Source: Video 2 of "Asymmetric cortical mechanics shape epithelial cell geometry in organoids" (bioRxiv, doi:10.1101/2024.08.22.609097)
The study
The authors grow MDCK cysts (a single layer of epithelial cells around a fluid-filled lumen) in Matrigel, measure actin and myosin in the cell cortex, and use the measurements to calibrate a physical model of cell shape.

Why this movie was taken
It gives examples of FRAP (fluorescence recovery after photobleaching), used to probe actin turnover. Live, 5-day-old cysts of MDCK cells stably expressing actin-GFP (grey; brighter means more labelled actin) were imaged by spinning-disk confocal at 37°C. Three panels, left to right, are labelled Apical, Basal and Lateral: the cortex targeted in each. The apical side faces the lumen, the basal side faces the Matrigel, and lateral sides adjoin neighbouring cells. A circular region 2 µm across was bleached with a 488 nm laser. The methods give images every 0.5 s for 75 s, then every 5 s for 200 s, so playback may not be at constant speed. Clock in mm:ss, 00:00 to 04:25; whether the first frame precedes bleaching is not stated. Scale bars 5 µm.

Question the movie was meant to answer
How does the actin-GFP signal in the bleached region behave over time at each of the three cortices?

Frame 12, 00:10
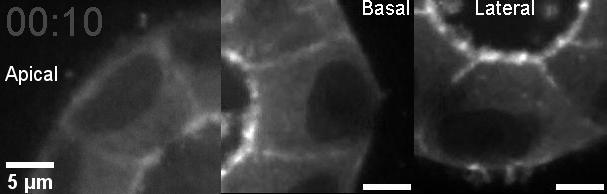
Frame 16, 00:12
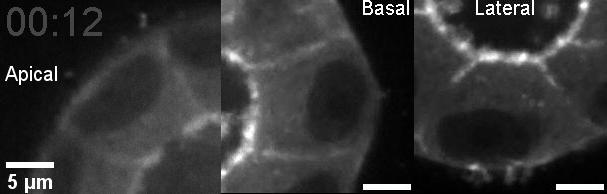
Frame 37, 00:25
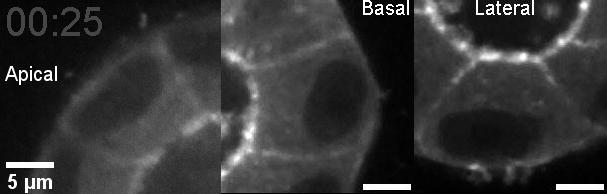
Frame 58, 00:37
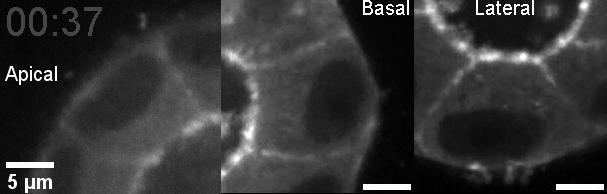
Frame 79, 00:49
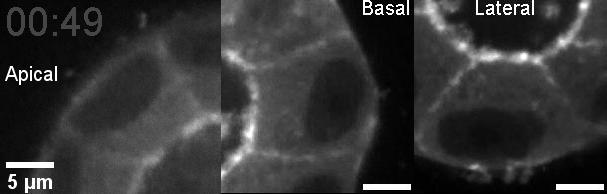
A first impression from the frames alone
A basal actin focus is rebuilt near its old site as a streak, compacts and bulges toward the matrix, then disperses. Frames: the compact focus is gone at 00:10. An elongated streak is distinct near the same site by 00:37 and strengthens to about 01:25. It becomes compact, with a small outward bulge, at about 02:35, then dims to a remnant by 04:25 while the pointed outline stays. A simple FRAP curve would rise to a plateau; this rises and falls as the edge changes shape. Inference: the site may keep a nucleator or adhesion that survives the bleach and drives a transient assembly pulse or small protrusion. A fixed circle here would mix turnover with remodelling.

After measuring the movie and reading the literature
Bleached basal actin streak refills, then spreads
In one cell of a kidney-cell cyst, a streak of actin at the outer surface refilled within about a minute after laser bleaching, brightened and then spread out, while the cell edge on either side pulled back further than the streak's site and left a small bump.

The evidence is one basal FRAP example, one cell. Cause cannot be tested here: there is no adhesion or membrane marker, no z-stack and no second bleached basal patch.

What is seen. Before bleaching, the matrix-facing cortex carries a bright focus with a dimmer tail below. Bleaching left 8-11% of signal at the focus and 20-32% lower down. Within a minute a streak about 2 µm long appeared. Its tail matches the pre-bleach tail (r = 0.98), and that tail is not blur from the focus, because the mirror rows above are much dimmer. The tail regained 0.86-0.95 of its brightness, the focus only about half. So the streak is largely an old structure refilling. Bleaching removes fluorescence and leaves filaments, so survival of the structure is no sign of a special nucleator (established knowledge).

The compact signal then rises to 0.70 and falls to 0.51. The same measure does not rise and fall at the apical or lateral sites. The fall is mainly spreading: area grows from 254 to 407 pixels while excess drops 17%. That 17% is not acquisition bleaching, since references do not fall. Some earlier strengthening is a 4-7% brightness step shared by all panels.

The bulge is mostly relative. At four fixed thresholds, from 75 to 152 s, the flanks retract 2.4-4.5 pixels and the site only 0.4-1.7. Against a purely passive account, the focus rows re-advance 0.1-0.15 µm between 115 and 192 s, without passing their 75 s position. A small protrusion is therefore weakly possible, and tilt through the single focal plane is not excluded. Attachment to matrix is an inference.

An unbleached basal focus in the Lateral panel persists for 265 s, dimming about 14% after the bleach frame. None of the four other movies opened contains a bleached basal patch.

The source paper plots a basal mean that plateaus for 30 cells (Fig. 4e) and averages the bleached region; it does not describe remodelling. The fixed-circle concern is fair but ordinary: the fixed basal curve sags from 0.65 to 0.54, and the lateral one sags similarly. One example says nothing about the mean.

The nearest paper opened, PMC9639824, already shows that bulk movement distorts fixed-region actin FRAP in stress fibres. Stationary basal adhesions under moving epithelia are known in fly follicles (PMC8610420). What is left is a single instance in an MDCK cyst. Verdict: turnover mixed with remodelling and drift, low interest. Bleaching several basal patches with paxillin and membrane markers in z-stacks would decide.

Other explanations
1. Transient assembly pulse with a small protrusion (first reader). For: compact peak rises to 155 s and falls, not seen at the apical or lateral site; focus rows re-advance 0.1-0.15 µm at 115-192 s. Against: no net advance beyond the 75 s position; flank retraction is several times larger; late dimming is largely spreading. About 12%.

2. Tilt or movement through the focal plane. For: single plane, tissue shifts 2-6 px from 75 to 155 s, excess falls 17% without a reference fall. Against: apical sharpness near constant, 0.030 to 0.028; adjacent spike stays visible. About 15% as the main cause of the late rise and fall; it cannot be excluded as a contributor.

3. Acquisition artefact. For: the 4-7% step. Against: too early and small for the later fall or the shape change; edge result survives step correction. Under 3% as the whole account.

4. Reaction to the bleach laser. For: all changes follow it. Against: inward drift also involves membranes and apical cortex micrometres away. Not testable here; a few per cent.

5. A different structure arriving. For: late peak lies 0.5 µm inward. Against: tail match r = 0.98 and nearby tissue moved similarly. Overlaps with 2; a few per cent.

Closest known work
NEAREST: PMC9639824 (opened, passages). FRAP of beta-actin in stress fibres for over 900 s; bulk flow moves the bleached site, so a fixed region gives an abnormal curve. Same: fixed-region actin FRAP mixing turnover with movement. Differs: cultured A7r5 cells, longer record, no compaction or edge bump. Left as new: only that a similar mixture is visible in one basal patch of an MDCK cyst, with the edge lagging at that site.

PMC8610420 (opened, passages): fly follicle cells; integrin adhesions on basal stress fibres stay stationary on the matrix for a mean of 13 min while cells move. Same: basal sites held while an epithelium moves. Differs: fly tissue, adhesion marker, no bleaching in the passages read.

PMC11001887 (opened, passages): basal actomyosin pulses with ruffles and focal adhesions in fly follicle cells. Same: minutes-scale change of basal actomyosin. Differs: recurring and tissue-scale, not after bleaching.

PMC3312244 (opened, passages): review of actin at focal adhesions; background.

PMC7263567, PMC2821400, PMC7810754 (not opened; title and abstract only): integrins and basal networks, actin FRAP in Vero cells, basal lamellipodia in extrusion.

My searches found no paper describing this sequence in MDCK cysts; the searches covered titles and abstracts only.

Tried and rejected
- 'The edge at the site stayed put' (my earlier reading): narrowed. It recedes 0.4-1.7 px from 75 to 152 s, less than its flanks, and the focus rows re-advance 0.9-1.4 px from 115 to 192 s.
- Steepest-slope edge: not used, it switches between the inner bright peak and the outer rim (SE up to 0.84 px).
- Half-maximum edge: direction agrees on flanks, but it moves outward as the peak dims.
- Streak as wholly new: rejected. Tail as blur of the focus: rejected by the mirror test.
- Late fall as acquisition bleaching: rejected, cytosol and apical references do not fall from 155 to 265 s.
- Fixed-circle late decline as specific to basal: rejected, the lateral site declines similarly.
- Unbleached focus as perfectly stable: narrowed. It dropped about 19% across the bleach, then about 14% by 258 s.
- Absolute-threshold scan from inside the cell failed. Whole-panel and nucleus phase correlation gave near-zero drift, contradicted by template matching. Nucleus area was unstable, 2155 to 802 px. None used.
- Cytosol-normalised tracked curve reaches 1.21; its denominator falls as tissue drifts, so it is not read as recovery.
- Movie 8 patches change between 5 min frames, drug state unclear; not counted as untreated. Movie 9 has 15 min frames, too slow.

